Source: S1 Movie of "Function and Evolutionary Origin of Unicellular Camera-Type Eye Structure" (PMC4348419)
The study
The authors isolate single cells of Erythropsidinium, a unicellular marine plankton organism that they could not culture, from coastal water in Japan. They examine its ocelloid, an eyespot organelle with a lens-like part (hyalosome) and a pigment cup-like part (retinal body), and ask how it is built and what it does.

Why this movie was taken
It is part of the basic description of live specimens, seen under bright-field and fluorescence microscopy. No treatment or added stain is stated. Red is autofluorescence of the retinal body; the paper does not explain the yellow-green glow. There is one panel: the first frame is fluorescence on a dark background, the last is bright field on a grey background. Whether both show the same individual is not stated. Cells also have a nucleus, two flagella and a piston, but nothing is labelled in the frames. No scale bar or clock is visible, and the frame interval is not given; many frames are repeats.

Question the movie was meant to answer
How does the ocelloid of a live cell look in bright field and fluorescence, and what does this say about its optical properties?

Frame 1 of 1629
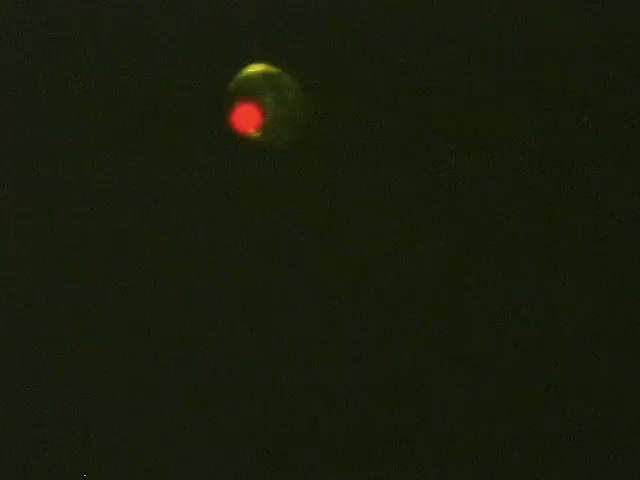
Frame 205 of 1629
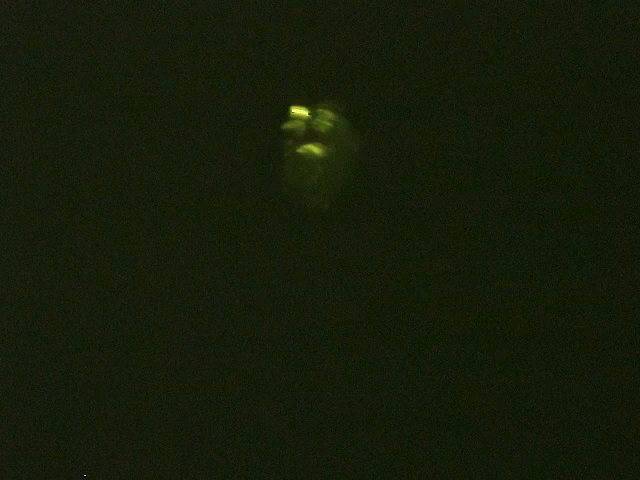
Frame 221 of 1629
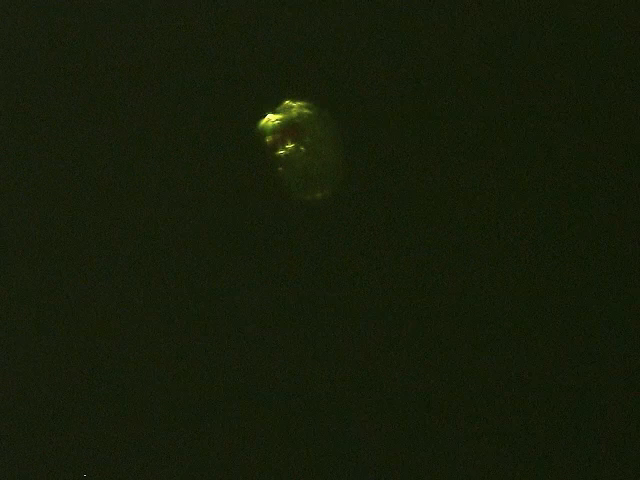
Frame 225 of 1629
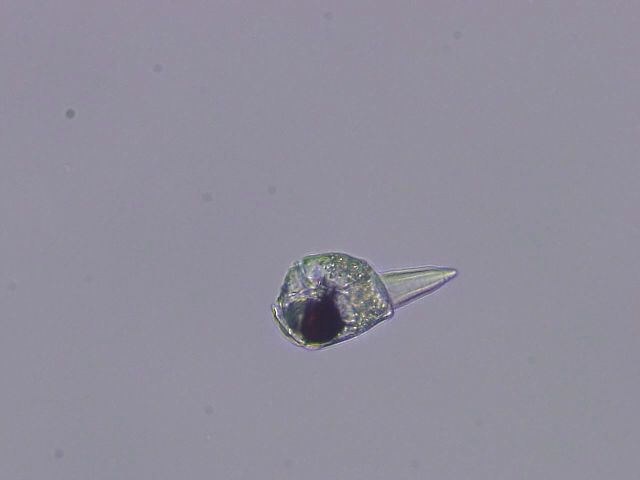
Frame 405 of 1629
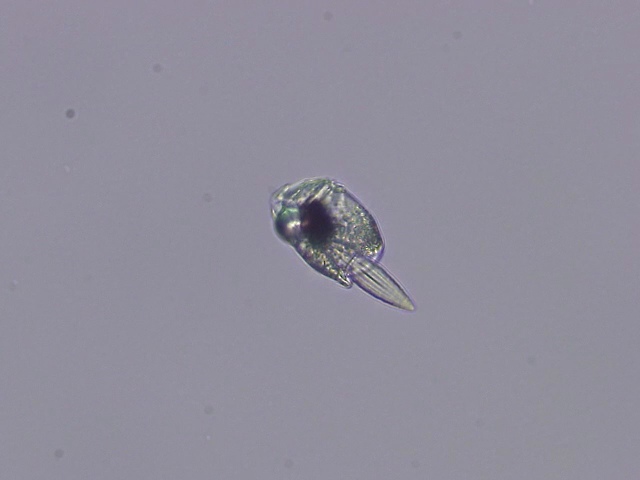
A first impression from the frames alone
Retinal-body emission depends strongly on direction, and the bright disc may be the cup seen through the lens. In one continuously followed cell, the autofluorescent disc is intense through frame 140, then almost absent by 205 with the background unchanged. Another followed cell goes from a bright disc (977, 1024) to a dark area (1145). In the bright poses the emission is a smooth, nearly circular disc, whereas bright field shows an irregular pigment mass. At 977 and 1024 a dark band surrounds the disc, so only the core of a larger pigmented cup seems to shine. Inference: the disc could be the hyalosome aperture filled with cup emission, with the same lens concentrating the excitation, as in a retroreflecting eye. Pigment screening alone could also give a dark rim and a dark side.

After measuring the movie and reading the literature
Eye-like organelle glows red only at some angles
In two of three filmed sequences of Erythropsidinium, the red glow of the eye-like organelle goes from a bright disc to nothing as the cell rolls (in the third it only dims), which the authors already report in their movie legend and Figure 1C.

The ocelloid of Erythropsidinium is a lens, the hyalosome, set over a dark cup, the retinal body. The first reader saw that the cup's red autofluorescence depends on which way the cell faces and proposed that the bright disc is the cup seen through the lens, with the lens also concentrating the excitation. The decisive tests cannot be run on this movie: no cell lacks its lens, no fluorescent cell is paired with its bright-field image, and the red is clipped.

The observation holds for both cells named. Red disappears fully in 2 of 3 fluorescence segments. In the opening segment it falls from 177,000 units at frame 181 to 12 at 187, with constant background and later frames sharper than the bright ones. In the small cell after the cut it falls from about 60,000 to under 500, again as sharpness rises. There the disc narrows from 18.5 to 12 px while its peak is still at the ceiling, and only then dims, as a recessed opening would when turned. A yellow ball, presumably the hyalosome, emerges beside it, and a dark crescent remains.

The middle segment is weaker. Its zeros are motion-blurred. In still, sharp frames red is 3,900-6,600 in one pose and 23,500-33,000 in a later one. That return excludes bleaching there, but red never vanishes at rest, no round disc appears, and the signal varies about twofold in what looks like one pose. In the small cell some bleaching may add to the slow early decline.

Other details also count against the stronger reading. The smooth disc is partly clipping, the disc begins as two lobes at 940, and the dark rim is incomplete. Some red is seen beside the ball at 1051-1066. Published sizes of lens and cup conflict between figures, so they cannot tell which one the disc matches.

A view into the cup opening is therefore well supported for two segments; a lens-filled aperture is about even; focusing of excitation is untested. Cup geometry with pigment screening alone is not excluded.

The source paper already reports the main point. Its S1 legend says autofluorescence shows in front and back but not side views, and its Results credit the hyalosome's lens effect. Figure 1C prints the dark, oblique and full-disc poses and labels the disc H. S3 Fig and the Discussion add light concentration. The only other movie, a DAPI stack, cannot test it. What is left is quantification, a small exception in the middle segment, and an untested optical idea.

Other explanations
1. Cup geometry and pigment screening with no lens contribution. Explains the loss, rim and narrowing; red is still seen beside the yellow ball at 1051-1066, so some reaches us without crossing the ball. It does not by itself give the enlarged front image that the authors describe. Not excluded, about 45% as the full story.

2. Bleaching. Excluded in segment 2 by the return of red. In segment 1 loss within 9 frames during a roll makes it unlikely. In segment 3 red only falls and never returns, so some bleaching may contribute to the slow decline 940-1030; it does not explain narrowing at a clipped peak. As main cause below 5%.

3. Defocus. Sharpness rises as red vanishes in segments 1 and 3. Below 5% for the loss; it may explain the small drifts.

4. Splice or gain change. Background constant within each segment and transition frames followed. Below 5%. Gain differs between segments.

5. Red from a food vacuole. It sits at the ball and the dark crescent, and the authors assign it to the retinal body. Below 5%.

6. Two lobes at 940 as a dividing retinal body (Fig 7) or a lens-split image: undecided.

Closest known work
Nearest: PMC4348419 (source, passages and figures opened). Same movie, same direction dependence, same lens reading. Left as new: only the quantification, the remark that segment 2 keeps dim red in a resting pose, and the untested retroreflector idea.

PMC4758948 (passages opened): Synechocystis cells as microlenses focusing light on fluorescent material; same optics, no pigment cup.

PMC9824129 (passages opened): review citing Francis 1967 for lenses concentrating rays into the Nematodinium pigment cup; no autofluorescence result in passages read.

PMC13560084 (passages opened): transcriptomes suggest ocelloid plastids lack photosystem II; bears on the emitter, not on direction.

PMC2694157 and PMC7619489: seen in search only, not opened.

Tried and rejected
Bleaching, defocus, splice and gain change checked by red sum, background, sharpness and empty-background controls. My earlier use of the near-zero values in segment 2 as full losses is withdrawn: those frames are motion-blurred, and only the 4-8-fold change between still poses stands. Smooth disc shape rejected as evidence because it is clipped. Disc against lens or cup size: no answer; the yellow ball has a half-height radius of only 4-5 px and may be a highlight, the dark crescent could not be segmented, and published sizes conflict. Bright-field pigment (49 x 40, 45 x 28 px) cannot be paired with a fluorescent individual.

